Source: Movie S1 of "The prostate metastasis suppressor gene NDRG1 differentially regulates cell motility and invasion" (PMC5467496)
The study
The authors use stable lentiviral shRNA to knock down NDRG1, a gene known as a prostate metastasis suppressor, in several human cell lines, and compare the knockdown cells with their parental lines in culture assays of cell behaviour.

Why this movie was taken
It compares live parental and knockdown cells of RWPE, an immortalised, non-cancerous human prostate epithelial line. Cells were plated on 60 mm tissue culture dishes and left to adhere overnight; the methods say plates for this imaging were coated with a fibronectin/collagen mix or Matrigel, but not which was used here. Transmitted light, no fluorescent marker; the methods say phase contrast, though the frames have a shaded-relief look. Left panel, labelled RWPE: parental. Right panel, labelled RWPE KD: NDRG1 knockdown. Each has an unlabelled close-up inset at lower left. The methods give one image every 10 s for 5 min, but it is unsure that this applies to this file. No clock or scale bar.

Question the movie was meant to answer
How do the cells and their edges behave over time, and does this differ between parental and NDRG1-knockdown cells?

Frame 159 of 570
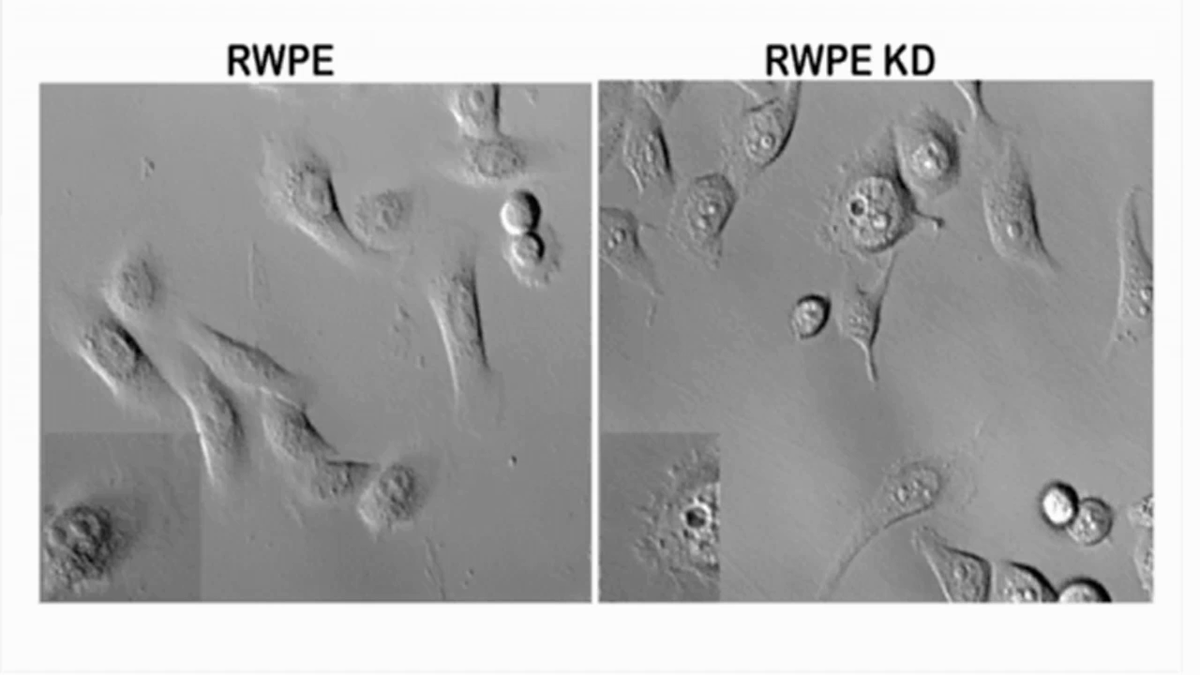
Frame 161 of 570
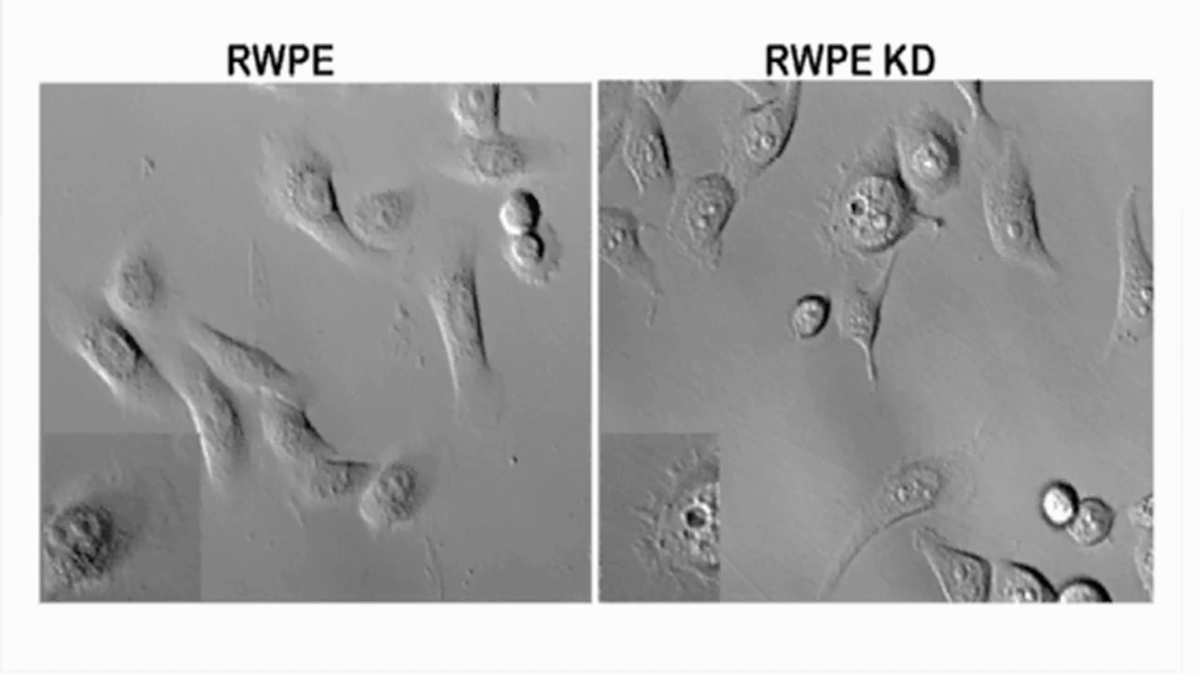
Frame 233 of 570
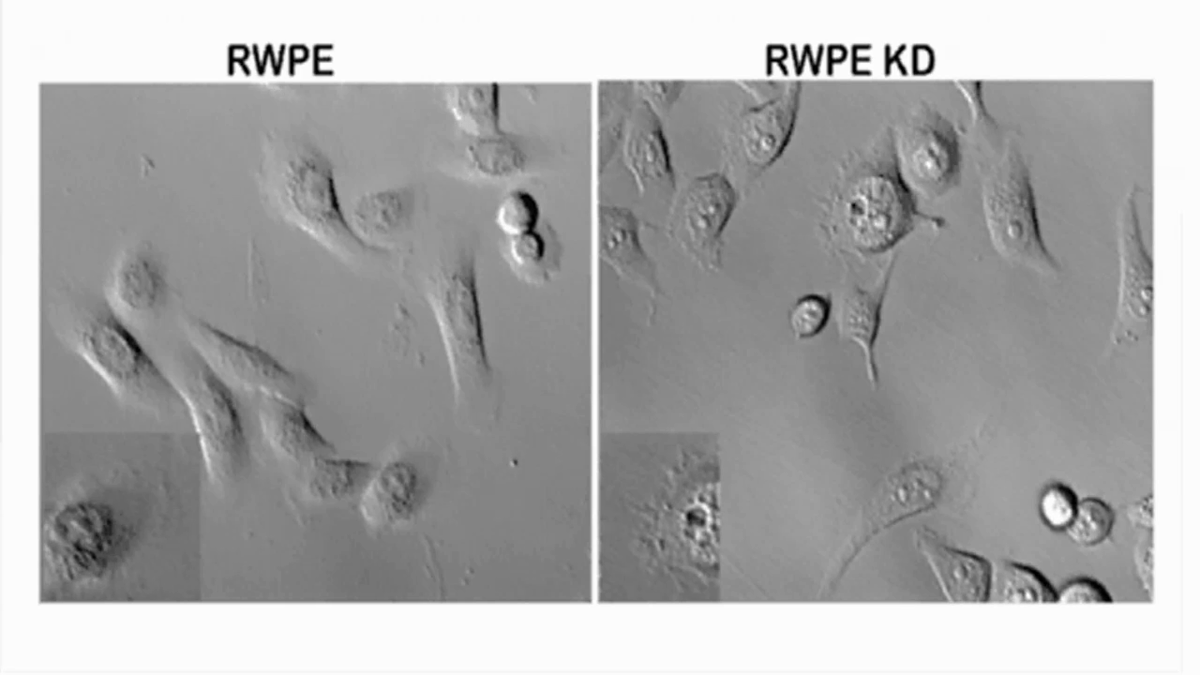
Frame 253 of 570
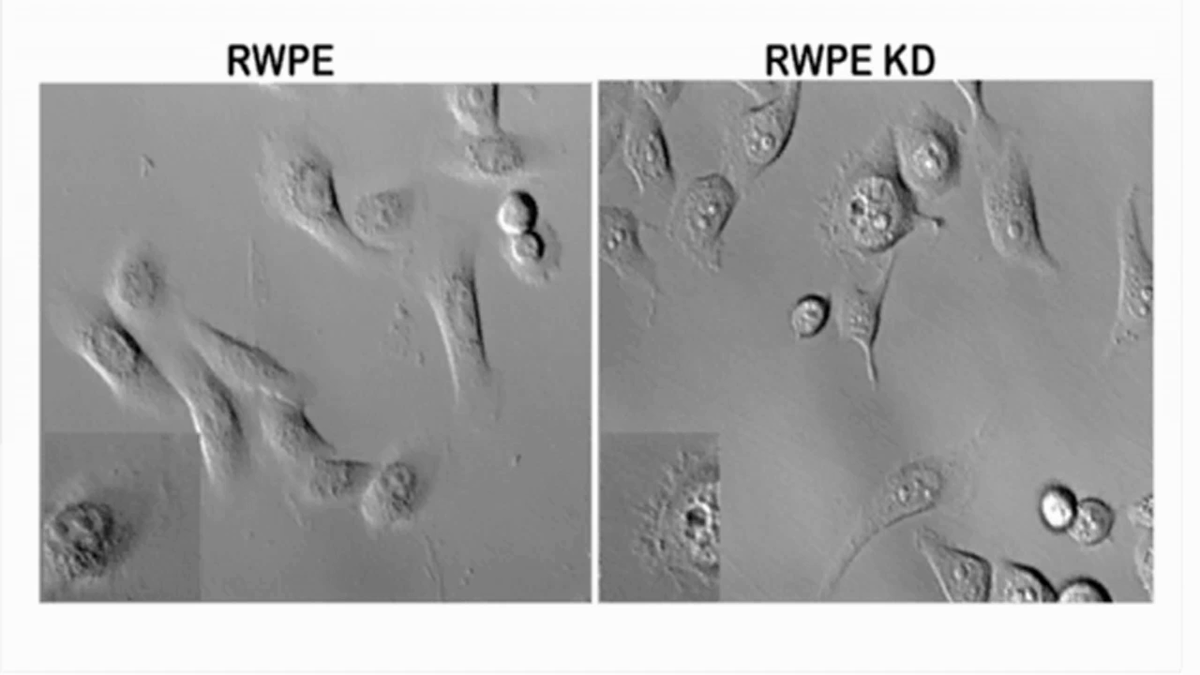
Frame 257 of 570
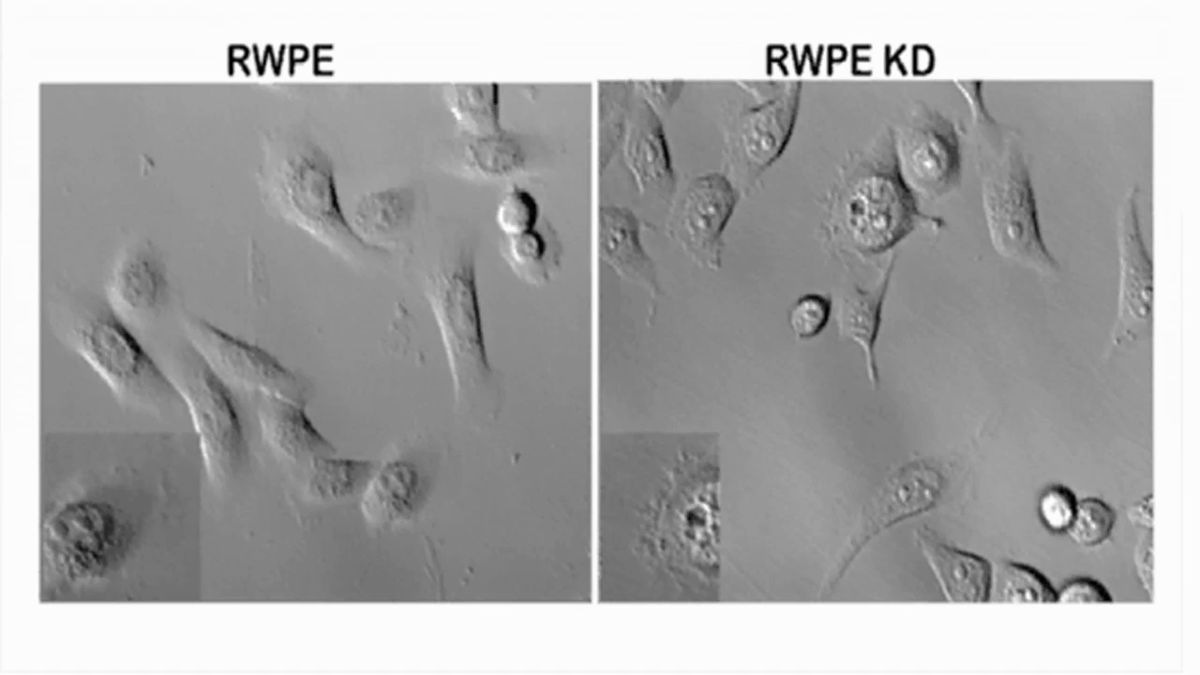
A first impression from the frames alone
An anchored knockdown cell keeps rebuilding its spiky margin without advancing. Seen: fingers lengthen and fade, a rim ridge forms and breaks up, bristles rise and subside, and one long spike remains. The dark rimmed vacuole, knobbed process and body stay put. Known: in colorectal cancer cells NDRG1 loss activates CDC42 and promotes filopodia (PMC8120473, cited in the notes). Inference: protrusion is uncoupled from traction, perhaps because new adhesions fail to mature or no front dominates. A metastasis-suppressor knockdown might be expected to move more, not less. Only one cell is resolved well, and compression alters fine detail.

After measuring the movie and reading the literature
Spiky knockdown cell reworks its edge without moving
One cell with reduced NDRG1 keeps pushing out and pulling back thin spikes while its body stays put, which is what the authors already say this movie shows, but its busy edge is not typical of the other knockdown cells in view.

What cannot be said comes first. Whether failed adhesion maturation, a missing dominant front or Cdc42 causes the stillness cannot be tested here, and the one matched test I could run went against a raised edge turnover in knockdown cells.

The described cell is real. One knockdown cell keeps its body parked (0.4 px over 18 images) while spikes and rim segments appear, last a few images and are replaced. Fine texture at its margin decorrelates to 0.46 in the main panel and 0.64 in the inset, while its interior stays at 0.90-0.91. The file is only about 24 real images, each held for 24 frames; the change survives using settled images only. 'Without advancing' needs narrowing: the whole margin gains only 3-5 px on average, but one sector gained 10-19 px while its neighbour retracted 4-12 px.

Stillness is shared: 9 of 9 spread knockdown cells moved under 2 px, against 2 of 9 parental cells. Parental motion is inflated by about 7 px of stage drift, seen in debris and scratches. A difference remains after correction, median 5.6 against 1.1 px (p=0.03, one field each).

The busy margin is not shared. In automatic margin bands the knockdown cells turned over less than parental cells, lag-14 correlation 0.86 against 0.66 (p=0.009, 9 and 9), and the vacuolated cell was the most changeable of the knockdown nine. The bands are imperfect and parental motion contributes, so this does not prove lower turnover; it does deny support for higher turnover.

In Movie S2 one HEK293 knockdown cell behaves similarly, retaining 0.80 outline overlap against 0.43 for one parental cell. S3 was not measured.

The source paper already reports this. It says movement in this movie's knockdown cells was 'restricted to filopodial extensions that appeared to form and retract back', counts more filopodia in RWPE knockdown cells, shows slower spreading and wound closure, and notes that this is unexpected for a metastasis suppressor. It resolves the puzzle by showing more 3D invasion and matrix degradation in the same line. The colorectal study agrees on CDC42 and filopodia.

Verdict: observation confirmed in one cell, already in the source paper; mechanism plausible but untested. The remaining additions are cautions, parental stage drift and an untypical example cell, not new biology.

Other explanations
1. Ordinary edge activity, not raised by knockdown. For: KD bands turned over less than parental ones (lag-14 0.86 vs 0.66), hand-placed parental margins fell as low as 0.41-0.47, and parental RWPE cells carry spikes in Fig S2. Against: the paper counts more filopodia in RWPE-KD; parental motion itself lowers correlation. About 60% that turnover as such is not raised by knockdown.
2. An unusual or stressed vacuolated cell. For: it has the lowest lag-14 correlation of 9 KD cells and the large vacuole. Against: its stillness is shared by the other eight. About 35% that its margin activity is untypical for this reason.
3. Compression, focus or drift artefact in the KD margin. Against: interior stays correlated, field stable, structures last several images. About 5%.
4. Parental motion inflated by stage drift. Shown: about 7 px of drift; a corrected difference remains (p=0.03, one field each, cells not independent).
5. Clonal or off-target shRNA effect: not excluded; no NDRG1 rescue found in the passages read.

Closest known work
Nearest: PMC5467496 (opened; the source), same movie, same cells, same observation, same explanation. What is left: only the parental drift caution and the lack of raised margin turnover, neither a new biological finding. PMC8120473 (opened, selected passages): NDRG1 loss in colorectal cancer cells activates CDC42 and increases filopodia; differs in cell type and in linking filopodia to invasiveness. PMC3817791 (search abstract only, not opened): Rac-deficient fibroblasts lack lamellipodia; not NDRG1.

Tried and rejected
Repeated frames and compression: settled frames only, margin change persists. First edge-extent run was spoiled by a background patch containing a border; redone. First drift estimate used poor early frames; re-referenced to k=5. Two background marks that did not follow the drift were left out; they may be fixed image structure (inference). Hand-placed margin boxes gave similar turnover in some parental and the vacuolated KD cell; the automated bands then showed less turnover in KD. A specific KD dish speck could not be tracked, so KD drift rests on background texture that may be optical. Insets were matched to parental cell G (NCC 0.86), the largest mover, and the vacuolated KD margin (NCC 0.73), so they are not a matched pair.

